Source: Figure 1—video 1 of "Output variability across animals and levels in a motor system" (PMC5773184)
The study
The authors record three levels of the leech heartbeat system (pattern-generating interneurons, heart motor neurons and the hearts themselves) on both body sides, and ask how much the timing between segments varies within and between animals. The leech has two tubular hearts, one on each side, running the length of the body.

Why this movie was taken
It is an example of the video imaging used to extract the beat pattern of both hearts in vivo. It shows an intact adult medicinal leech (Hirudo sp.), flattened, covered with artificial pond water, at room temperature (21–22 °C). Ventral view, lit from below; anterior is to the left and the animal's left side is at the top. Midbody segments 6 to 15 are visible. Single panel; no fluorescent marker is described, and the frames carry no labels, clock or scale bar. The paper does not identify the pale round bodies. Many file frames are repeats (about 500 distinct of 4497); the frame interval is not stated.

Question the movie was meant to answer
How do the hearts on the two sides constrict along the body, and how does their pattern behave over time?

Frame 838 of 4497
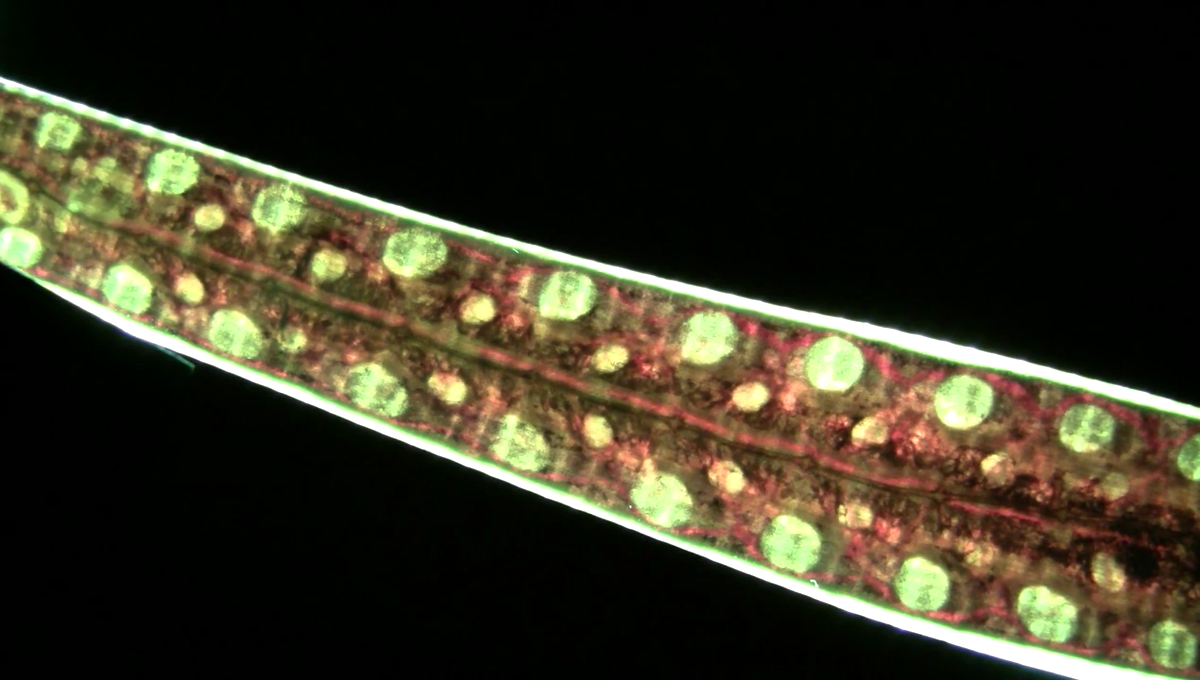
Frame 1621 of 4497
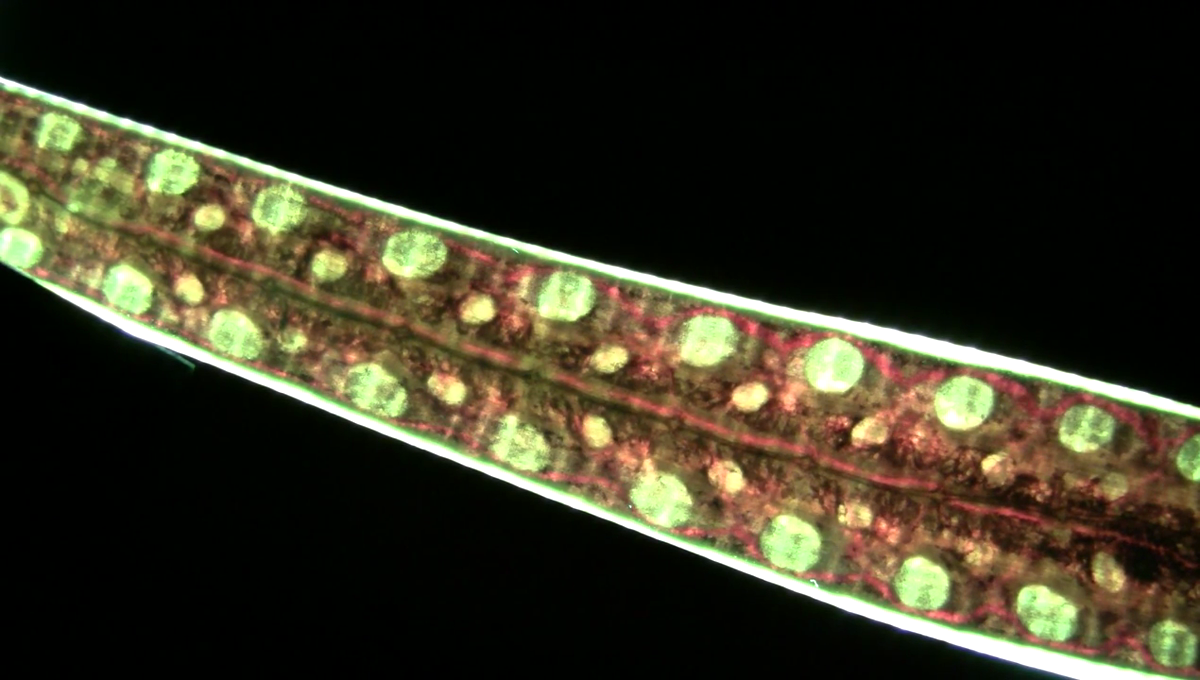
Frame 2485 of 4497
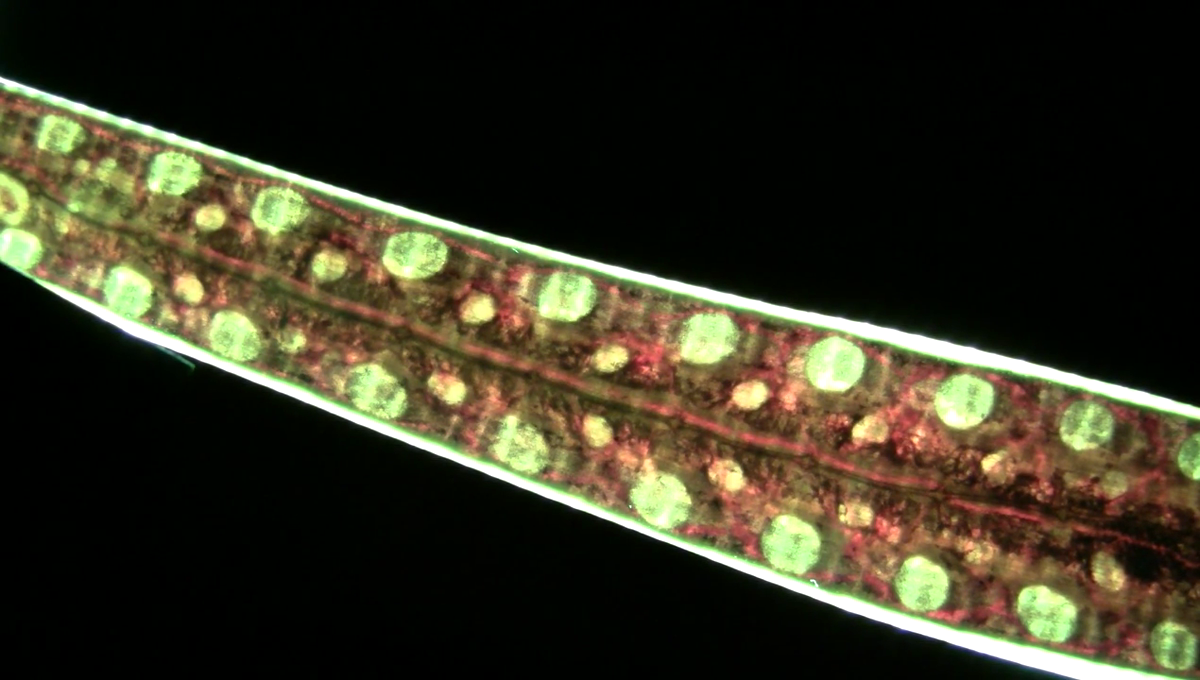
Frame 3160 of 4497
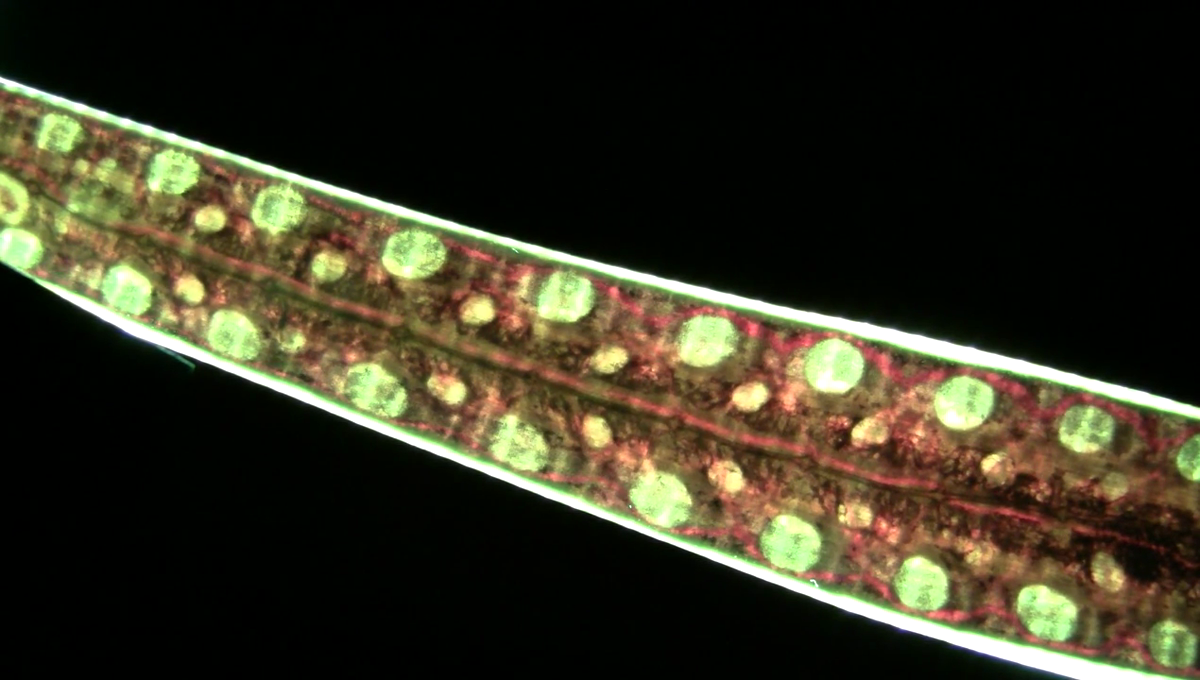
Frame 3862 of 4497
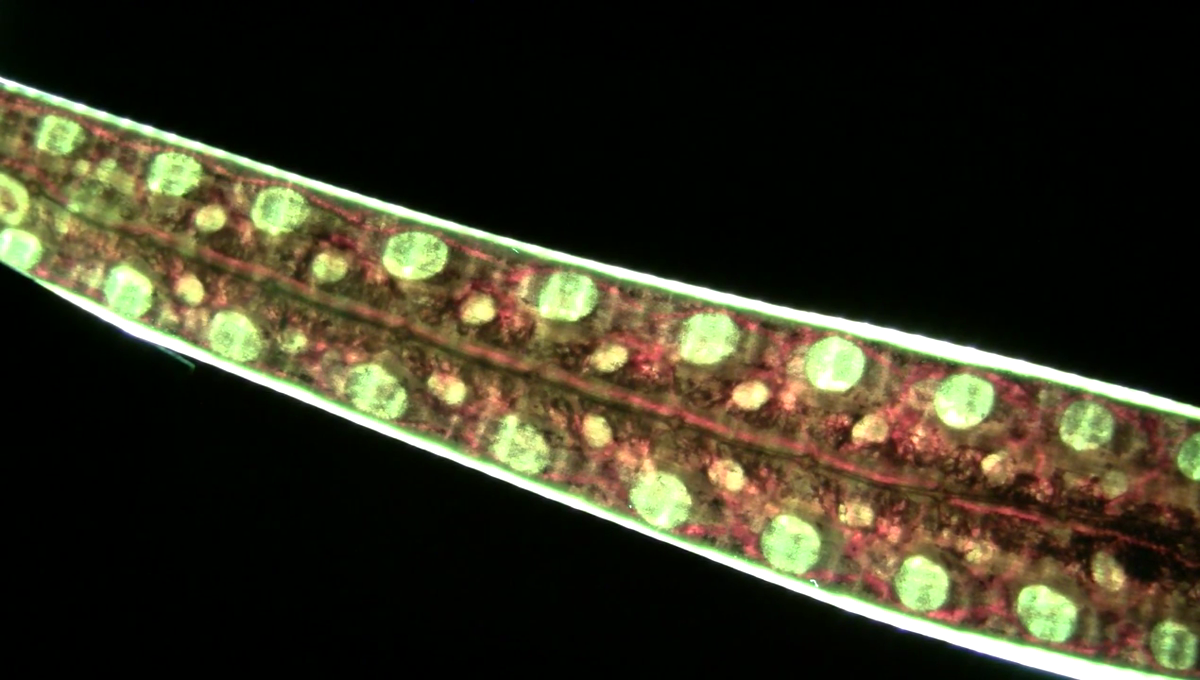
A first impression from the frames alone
Slow blood-poor stretches leave one mid-body point in both directions along the midline vessel and recur after about fourteen beats. Seen: a pale gap opens in the otherwise blood-filled midline vessel around frames 640-900, and pale stretches then move apart, one toward the head and one toward the tail, taking about nine beats to cross nearly a segment. A second departure starts near frame 2800. The kymograph independently shows the midline line losing blood contrast at about 700-900 and again from about 2850. Established: the vessel around the nerve cord is not one of the paired hearts, and heart motor neurons run at the beat period. Inference: this is a second, much slower process, for example local tone in the vessel wall, muscle around the nerve cord, or pressure from slow gut movement above it. A shared origin and outward spread suggest a local slow pacemaker, and if the origin lies at a ganglion or branch point it could mark one. Two events cannot establish a rhythm, and pale tissue sliding over the vessel is an alternative.

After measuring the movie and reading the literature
Slow pale waves along a leech's midline vessel
In one resting leech whose two side hearts beat about every five seconds, a much slower pale band crept along the red midline vessel, and twice it split at the same point between two nerve ganglia into a headward and a tailward wave; what contracts is untested, and a gut squeeze passing by is the likeliest cause.

What contracts cannot be settled from this movie: no gut wall is resolved, there is one animal, and the paper has no second movie. What moves is clear.

A leech moves its blood with two lateral heart tubes, and this movie was made to time them. I traced the red midline vessel and plotted its redness over time. The first reader's observation holds. At a point in the front half of the field, a pale band splits and travels headward and tailward at nearly equal speed, about 0.1 px per frame, crossing a segment in about nine heartbeats. Both departures seen (2 of 2) start there, about 13.7 beats apart, and the second copies the first (r 0.92 and 0.88). In all I followed nine tracks, seven headward. Repeat lags elsewhere range from 1552 to 3032 frames, on one or two repeats each. At an inferred 30 frames per second the departures are about 70 s apart.

The interpretation needs changing. A heart switch is not required: one lies near the first departure, none is evident at the second. The origin is not at a ganglion but at testis level between ganglia 9 and 10. The red line may be the dorsal vessel and not the vessel around the cord, since it changes sides of the dark cord and breaks at the crossing; this is inferred.

The vessel loses 57-73% of its red amplitude. The profile hardly narrows in three of four groups, but narrows 13% in the fourth. The brightened band is usually several times wider than the vessel, at least 26 px in 15 of 18 half-tracks, but narrow in 3. These favour a wider tube, probably the crop, pressing on or veiling the vessel (about 50%). Contraction of the vessel wall is a serious rival (about 33%): the band is mostly centred on the vessel, and blood is fuller ahead in 9 of 9 tracks, which both readings predict. Flank movement is inconsistent and sometimes outward, against a simple squeeze. Frames were not registered to landmarks, but heartbeat wobble is under 2 px.

The source paper does not report the waves in the passages and figures opened; its still of this animal plots hearts only. Later variance figures were not opened. The nearest opened work is chick embryo gut, where waves leave a recurring site in both directions. What remains new is this pattern in an intact leech, and if the tube is the crop it is ordinary gut motility. Deciding test: ten minutes at higher magnification with dyed crop contents and labelled blood.

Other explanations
(a) Peristalsis of the midline vessel's own wall, about 33%. For: redness loss is confined to the vessel, blood is fuller ahead in 9 of 9 tracks, one group narrows, green band often centred on the vessel. Against: changed band usually 3-5 times wider than the vessel; 3 of 4 groups do not narrow. Light spread from an emptying vessel could widen the band and was not tested. (b) Muscle of the nerve-cord sheath or ventral sinus, about 8%. Against: cord and ganglion outlines persist; the red line lies on one side of the dark cord anteriorly and on the other posteriorly, broken near x 945 as if passing behind it, so it may be the dorsal vessel. This identity is inferred from a single crossing. (c) A travelling pocket of clear gut fluid, local widening not contraction, about 7%. For: outward shift in some tracks. Against: near-symmetrical departure both ways, twice. (d) Heart coordination switch, under 2%: the first departure is near the only switch evident by eye, the second has none evident (1 of 2; intersegmental phase was not computed). (e) Drift, focus, bleaching, repeated frames: excluded.

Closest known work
Nearest opened: PMC9465477, chick embryo gut. A depolarised site starts two contractile waves moving symmetrically apart, the same site is the likeliest to fire again, colliding waves annihilate, 0.6-1.4 per minute. Same here: two-way departure from a recurring point, about 0.9 per minute (inferred frame rate). Different: bird embryo, identified gut muscle. What is left as new: seeing such a pattern along the midline of an intact leech, beside a heartbeat about 14 times faster. Collision and annihilation are not shown here. PMC3278399 (opened): leech circulation attributed to the two lateral heart tubes, switches every 20-40 beats; no slow midline waves in passages read. PMC5061737 (opened), leech gut symbionts: no gut-contraction passage for the words searched. PMC5773176 (opened), commentary on the source: nothing. PMC11903454 (not opened): wave origins in chick gut. The older leech circulation and gut-motility literature, and the source's imaging-methods papers of 2011 and 2014, were not found in the open collection, so prior description cannot be excluded.

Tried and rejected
Fixed tissue gaps: rejected, tracks slope. Link to heart switch: 1 of 2 departures only. One common repeat time: not supported, lags 1552-3032 frames, few repeats. Origin at a ganglion: not supported. Ring narrowing: absent in 3 of 4 groups, 13% in one. Band centroid as gut-versus-vessel test: uninformative. Fuller-ahead test: 9 of 9 but does not discriminate. Optical flow: inconsistent across 5 tracks. Landmark registration and a light-spread control were not run. Ten paper searches found no report of these waves.

